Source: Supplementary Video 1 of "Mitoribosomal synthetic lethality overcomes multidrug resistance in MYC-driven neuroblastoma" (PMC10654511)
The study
The authors test drugs that act on mitochondria in cultured human neuroblastoma cells. They use two MYC-amplified lines from the same patient: CHLA-15, from the tumour at diagnosis before therapy, and CHLA-20, from the relapse after multimodal therapy, reported earlier to be more resistant to various chemotherapeutics.

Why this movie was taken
It supports the live-cell growth measurements for mdivi-1, an inhibitor of DRP1, a protein that drives mitochondrial fission. Cells were plated in 96-well plates and treated the day after seeding. Images are phase contrast (no fluorescent marker), 10× objective, Incucyte live-cell imager, every 4 h for 72 h; the hours after treatment are printed at top left. There are eight panels: top row CHLA-15, bottom row CHLA-20; columns from left to right are 0 µM (vehicle control), 17.8, 33.3 and 56.2 µM mdivi-1. Scale bar 400 µm.

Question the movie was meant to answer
How do the number, shape and arrangement of the cells change over 72 h at each mdivi-1 dose, and do the two lines differ?

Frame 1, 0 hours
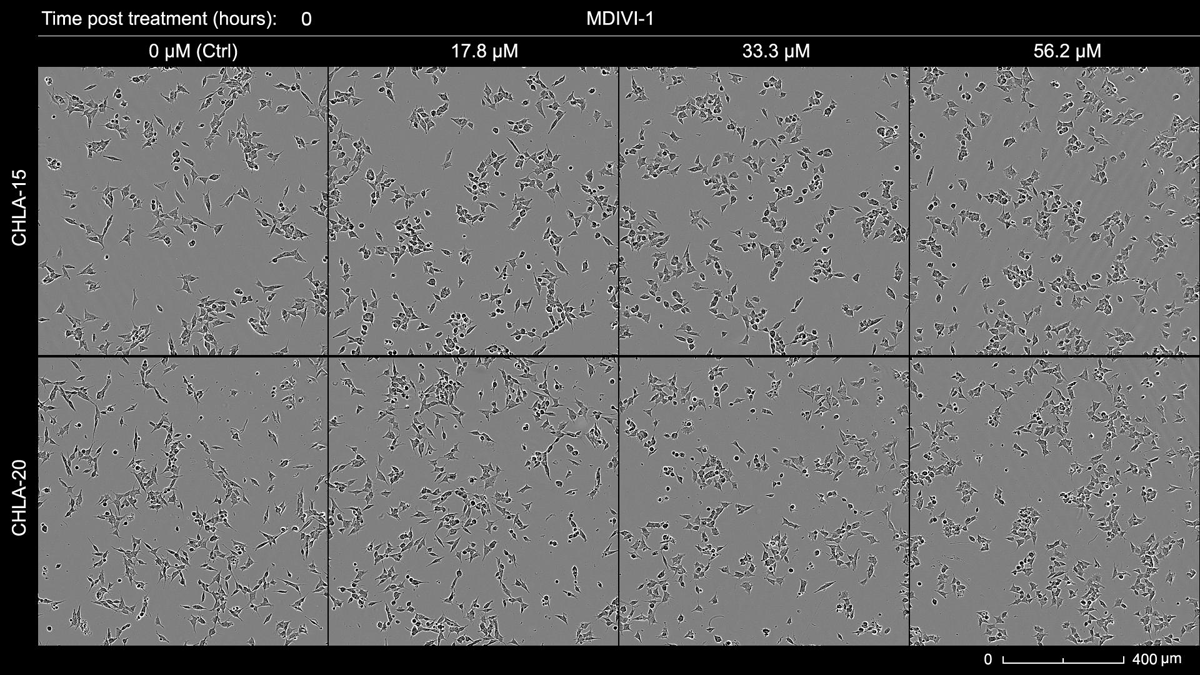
These are adherent neuroblastoma cells, tumour cells of the sympathoadrenal neural crest lineage, which grip the plastic, extend short neurite-like processes, stick to one another and divide. Their mitochondria form a network that fuses and splits; DRP1 assembles on the outer membrane and constricts it, and in other cells this fission helps share mitochondria between daughters at mitosis and clear damaged ones. Mdivi-1 was introduced as a DRP1 inhibitor, but it is also reported to inhibit respiratory complex I, so a growth effect here would not by itself prove blocked fission. Phase contrast cannot resolve the mitochondria at this scale; the readout is whether the cells attach, spread, multiply or die.

At time zero, a day after seeding, both lines have attached and begun spreading: most cells are spindle-shaped or angular with short pointed processes, singly or in small loose clusters, with much bare substrate between them. Scattered round, bright-edged cells could be mitotic, not yet spread, or dying; one frame cannot say which. No dose-related difference in shape is evident, as expected before the drug has had time to act. The CHLA-15 control field starts sparser than its treated neighbours, so each well is best judged against its own start.

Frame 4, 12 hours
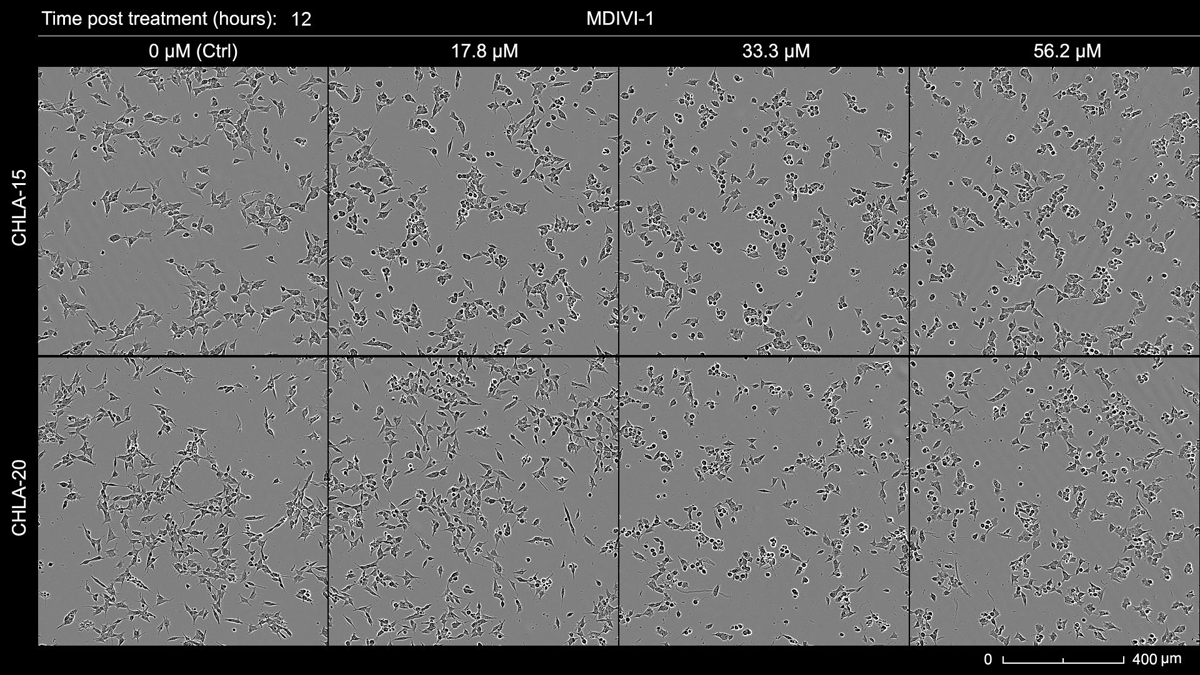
The drug's first visible effect is on how the cells hold their shape, before any clear effect on their number. At 33.3 and 56.2 µM, some cells of both lines draw in their processes and become compact and bright-edged, gathering in small, grape-like groups. In CHLA-20 at 33.3 µM rounded cells are already frequent by 4 h. The change is partial at 12 h: many cells even at 56.2 µM are still flat and angular. Controls stay flat and pointed and link into loose networks, while CHLA-20 at 17.8 µM still looks much like its control. CHLA-15 at 17.8 µM looks somewhat more compact, a first hint of a line difference.

Rounding within 4 h is too fast for mitotic arrest alone to explain, though mdivi-1 does cause mitotic arrest in breast cancer cells, independently of DRP1, and binds tubulin (PMC8137698). More likely the cells are weakening their adhesions and cytoskeletal support. In breast cancer cells the drug also causes rounding and then detachment of viable cells from about 6 h, through complex I rather than DRP1 (PMC11187114). That resembles what is seen here, but phase contrast cannot identify the target. Most rounded cells remain attached and intact, without widespread debris, so this is stress rather than demonstrated death.

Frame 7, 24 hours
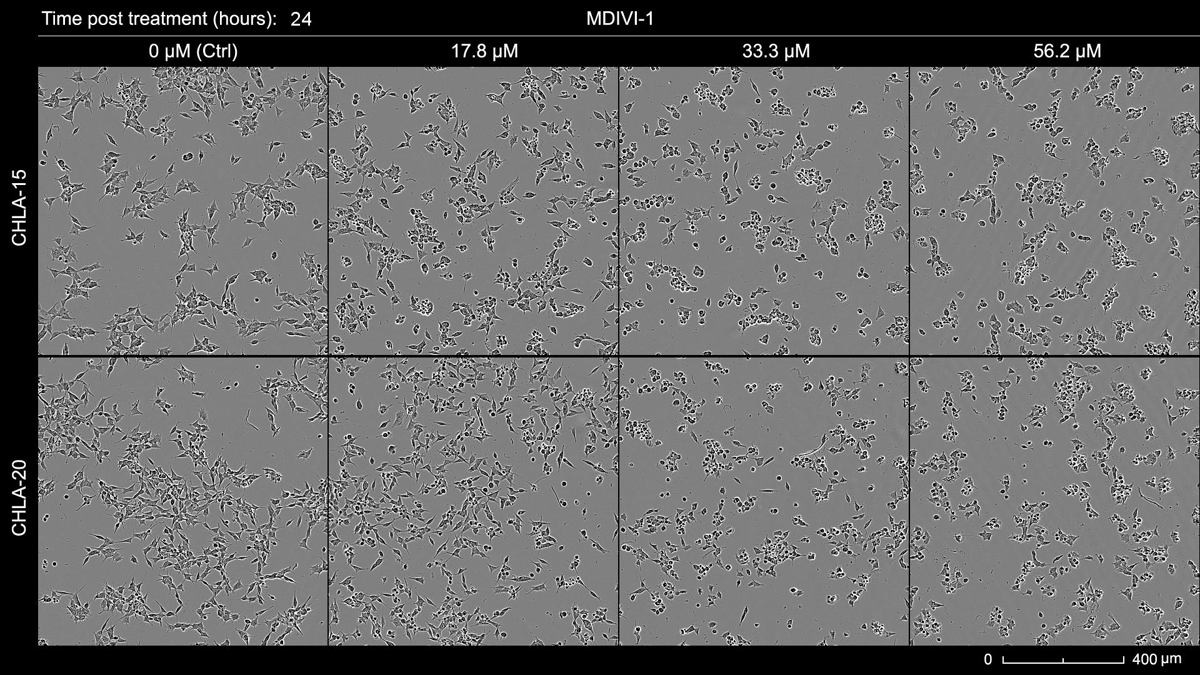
The treated cells are now giving up substrate contact in favour of one another. At 33.3 and 56.2 µM in both lines, the small groups seen at 12 h consolidate into larger, bright-edged clumps, some with a dozen or more cells, and at 56.2 µM the bare gaps begin to widen. Their total number does not clearly rise. Clumps this large probably form mainly as cells crawl or are pulled together, with cell–cell adhesion outcompeting weakened grip on the plastic, although some division inside them cannot be excluded. Such regrouping, with little debris, suggests that many cells are still alive and active, and some at 33.3 µM remain spindle-shaped.

At 17.8 µM, by contrast, cells of both lines are still multiplying: rough counts have risen about 1.5-fold since 0 h in each, close to CHLA-15's own control (about 1.5-fold) and a little behind CHLA-20's (about 1.8-fold). The lowest dose has therefore not yet blocked growth. CHLA-20 control cells join into broad, flat networks, while CHLA-15 control forms denser patches less strikingly. The line difference at 17.8 µM is in shape: CHLA-15 mixes spread cells with compact clumps, whereas CHLA-20 stays mostly elongated and dense, with only a few rounded groups.

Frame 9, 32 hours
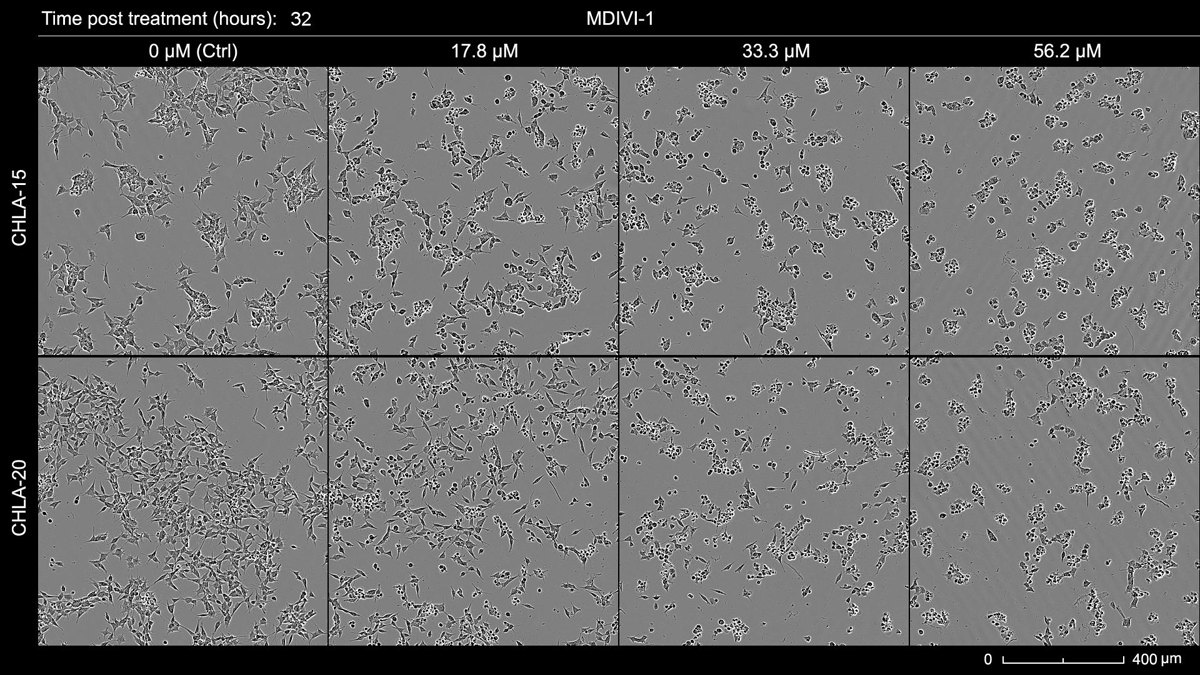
Growth and dose are now separating the wells more clearly. CHLA-20 control cells keep adding to their flat network, which closes toward a continuous sheet, most simply through division. At 17.8 µM, CHLA-20 cells mostly stay spread and elongated, but their earlier expansion has levelled off: the area they cover holds at about two thirds of the field from 24 to 32 h, and a handful of rounded heaps have formed among them. Slowed proliferation is probable, though heaping hides some cells. At 33.3 and 56.2 µM neither line shows a clear net gain. The cells remain in bright, rounded clumps with bare plastic between them, and at 56.2 µM few CHLA-15 cells still have pointed processes.

CHLA-15 control cells also gather into denser islands, so clustering is partly this line's normal habit. The more drug-specific change is the loss of spreading, since control islands keep flat, pointed margins. At 17.8 µM, CHLA-15 is intermediate, with rounded cells heaped among spread cells that join into chains, suggesting that adhesion is only partly compromised. Stalled numbers could mean arrest, or division balanced by death; sparse debris argues against mass lysis.

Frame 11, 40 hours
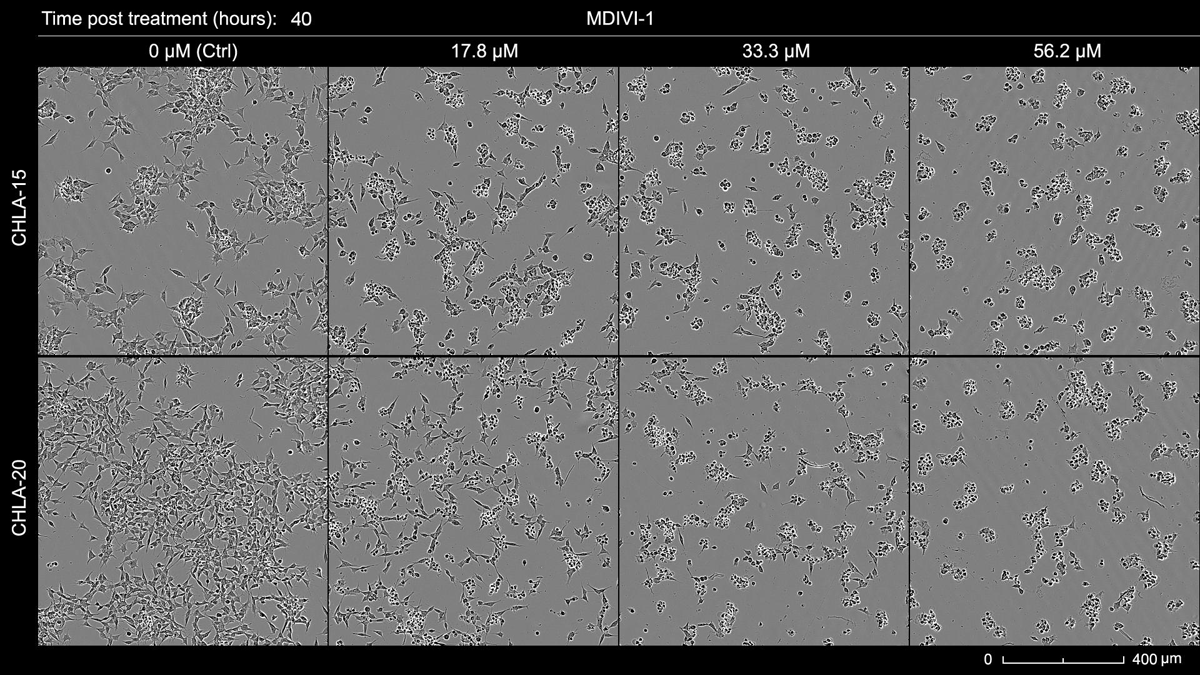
CHLA-20 cells at 17.8 µM are now doing widely what the higher doses provoked within hours. Many stay spindle-shaped, but the few heaps present at 32 h have become many bright, rounded ones, opening gaps in a field that was mostly evenly scattered. Their apparent tolerance therefore looks partly like a delay. Probably a milder stress takes longer to weaken their grip on the substrate, although crowding could also promote cell–cell contact. Crowding alone is a weaker explanation, because the denser CHLA-20 control keeps its cells flat as they pack into a thick, nearly continuous sheet over much of the field, consistent with continued division.

CHLA-15 at 17.8 µM moves further the same way: its chains shorten and gather into separate clumps, some still edged by pointed cells, without clear net growth. Its control islands thicken modestly. At 33.3 and 56.2 µM, clumps shift and merge slightly but neither expand nor break down. Some cells at 33.3 µM still hold processes, so growth appears stalled without wholesale cell loss.

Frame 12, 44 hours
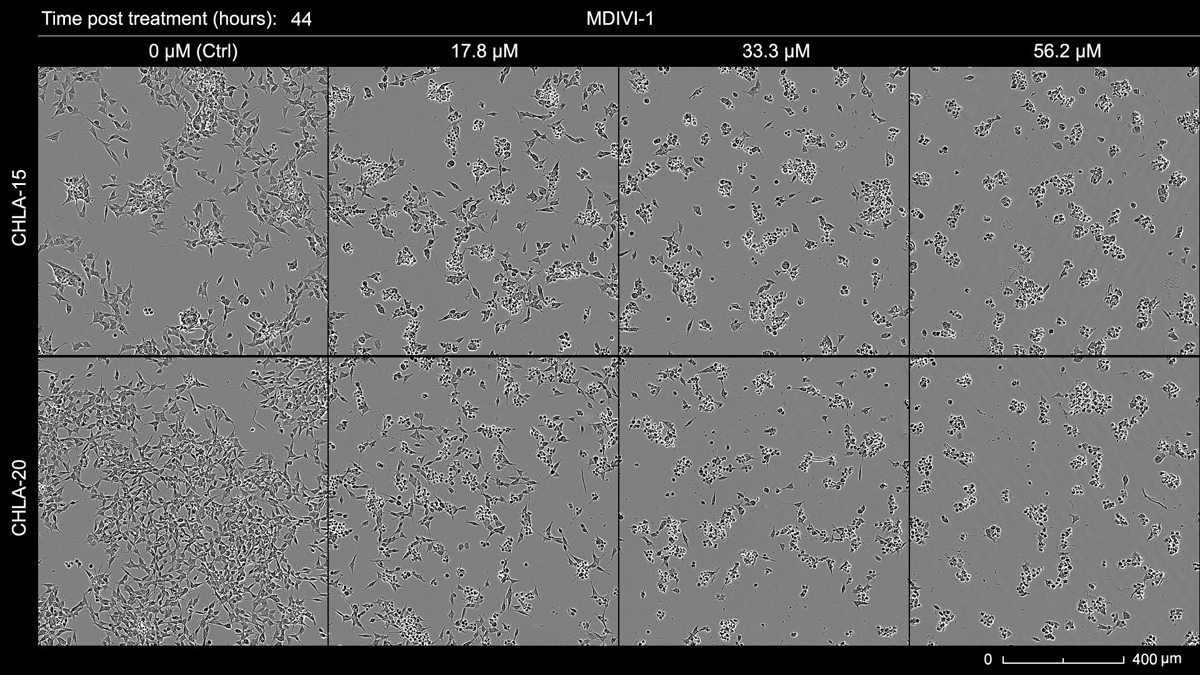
At the lowest dose the cells are still motile and keep remodelling their contacts, whereas at the highest dose they shift least. Over these four hours CHLA-15 cells at 17.8 µM rearrange extensively: some clumps tighten, while pointed cells lie between them and bridge neighbouring clumps with processes. Clumping here is therefore a shifting balance rather than a steady one-way retreat. CHLA-20 at 17.8 µM is similarly mixed, with rounded heaps among many cells that remain elongated.

At 56.2 µM, most clumps in both lines can be recognised in nearly the same positions, although a few change shape or join. The cells there probably retain enough grip to stay attached but have lost much of the protrusive, actin-driven activity needed to crawl. Energy shortage could explain this, but the movie cannot test it, and dead cells still stuck to the plastic would also stay put. At 33.3 µM, CHLA-15 cells still gather into larger compact masses, while CHLA-20 shifts less.

Control CHLA-20 cells extend their flat sheet into remaining gaps, through migration and probably division.

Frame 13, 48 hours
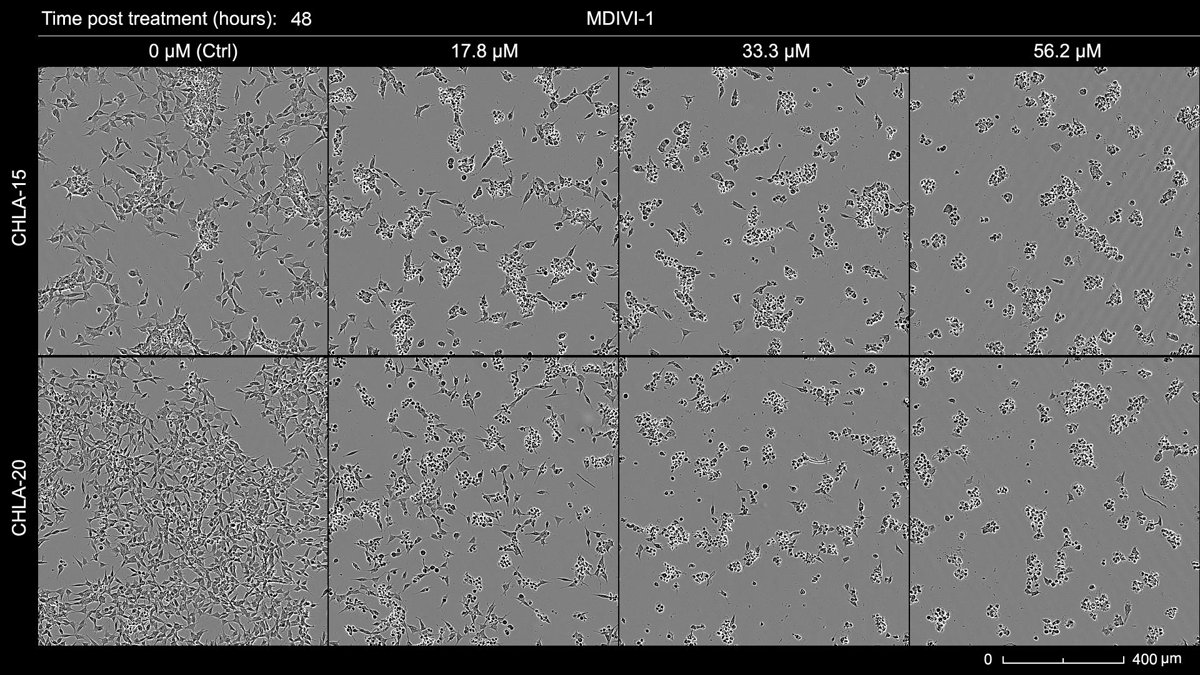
Cells at the lowest dose keep pulling together, and the balance has swung back toward clumping. In CHLA-15 at 17.8 µM, the loosely spread cells that lay between clumps at 44 h are fewer, and the clumps are larger and more compact with wider bare gaps. Elongated cells still project from their edges or link neighbours. These marginal cells probably retain enough traction to crawl and pull clumps together, while cells inside hold on mainly to one another, perhaps through cadherins. CHLA-20 at 17.8 µM also rounds up further, so the two lines now look more alike at this dose, although CHLA-20 keeps many spindle-shaped cells.

CHLA-15 cells at 33.3 µM continue to regroup, some with processes, whereas most clumps at 56.2 µM stay put in both lines. Without obvious clearance or spreading debris, the treated wells still suggest stalled growth more than mass death. Control CHLA-20 cells pack their flat sheet more tightly, so the growth gap keeps widening.

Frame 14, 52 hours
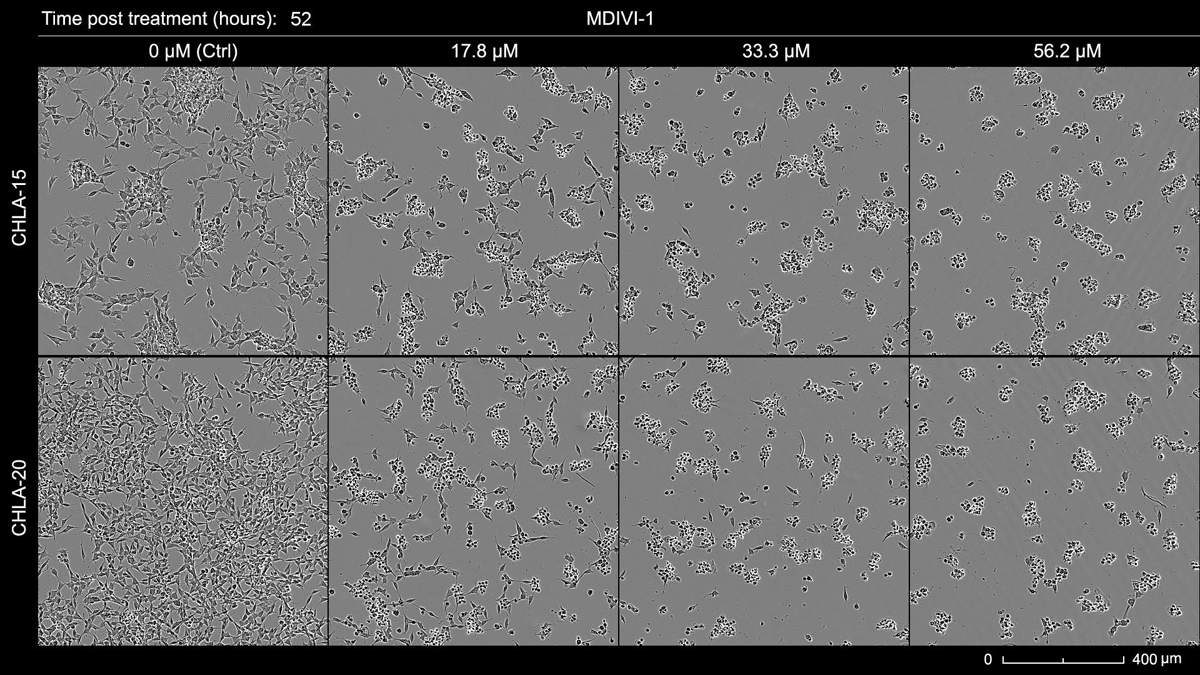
At 17.8 µM, cells of both lines keep exchanging neighbours, so their clumps behave as dynamic aggregates held by reversible contacts. In CHLA-15, some clumps separate while others join into a long band, with elongated cells bridging or anchoring its edges. CHLA-20 cells heap further into large, grape-like masses, with fewer spindle cells between them. The relapse line's early advantage in spreading has therefore largely faded at this dose. Cells that still grip the plastic probably supply the traction, while rounded ones are carried along by cell–cell adhesion.

At 33.3 µM, part of the CHLA-20 belt separates into discrete clumps, and CHLA-15 clumps also reshape. Even at 56.2 µM, a long CHLA-15 chain divides into two clumps, so contacts there can still part, although most clumps barely move.

Control cells keep multiplying: CHLA-20 cells spread into remaining gaps while staying flat, and CHLA-15 cells also cover more of their field. No treated well shows clear net growth. The area its cells cover shrinks or holds, which compaction can explain, so loss can be neither shown nor excluded.

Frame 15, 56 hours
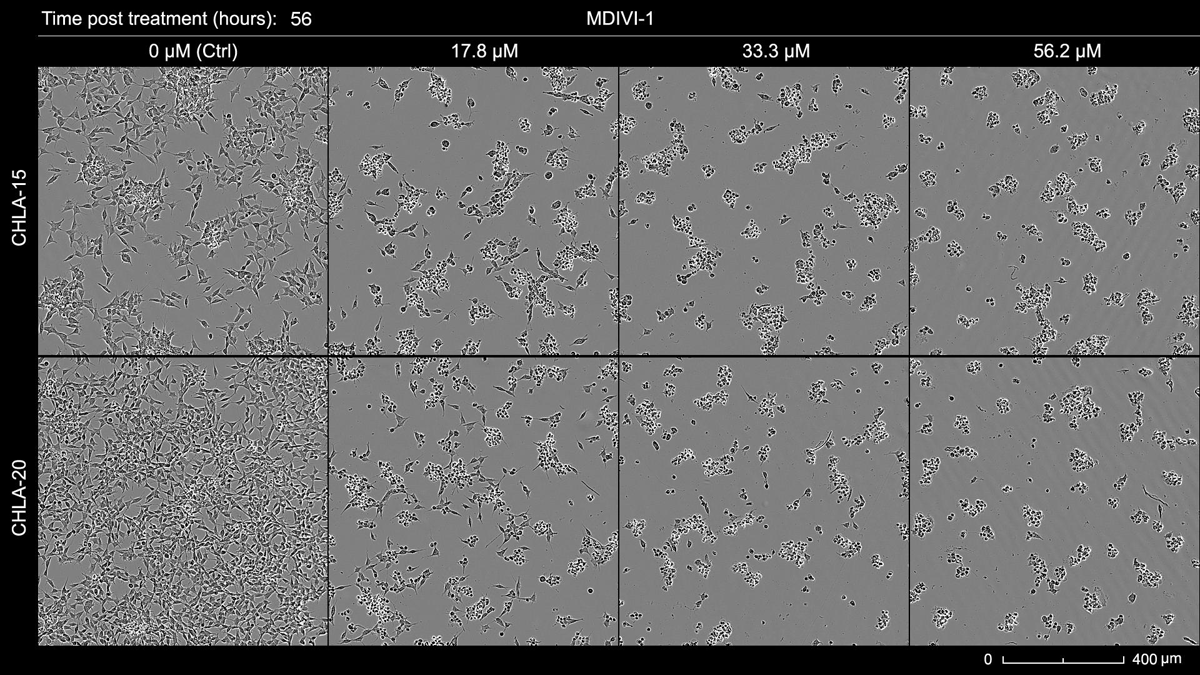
Control CHLA-20 cells have nearly run out of free plastic. Most open areas left at 52 h are now occupied by flat, pointed cells, forming an almost continuous sheet. Four hours is probably too short for division alone to close them, so cells likely crawled in from denser neighbouring regions, drawing on numbers built up by earlier divisions. CHLA-15 control cells stay spread between dense islands, with bare gaps remaining.

At 17.8 µM, CHLA-15 cells dismantle the long band and regroup into separate clumps. Elongated cells lie along their flanks and reach outward, which fits marginal cells supplying traction. CHLA-20 cells also re-form their clumps. Many spindle and pointed cells remain between them, but the bare gaps widen and the area the cells cover falls below half the field, so compaction continues.

At 33.3 µM, some clumps in both lines join into larger masses or chains, while most at 56.2 µM hold position. This redistributes cells without clear net growth, and the intact clumps still argue against mass lysis.

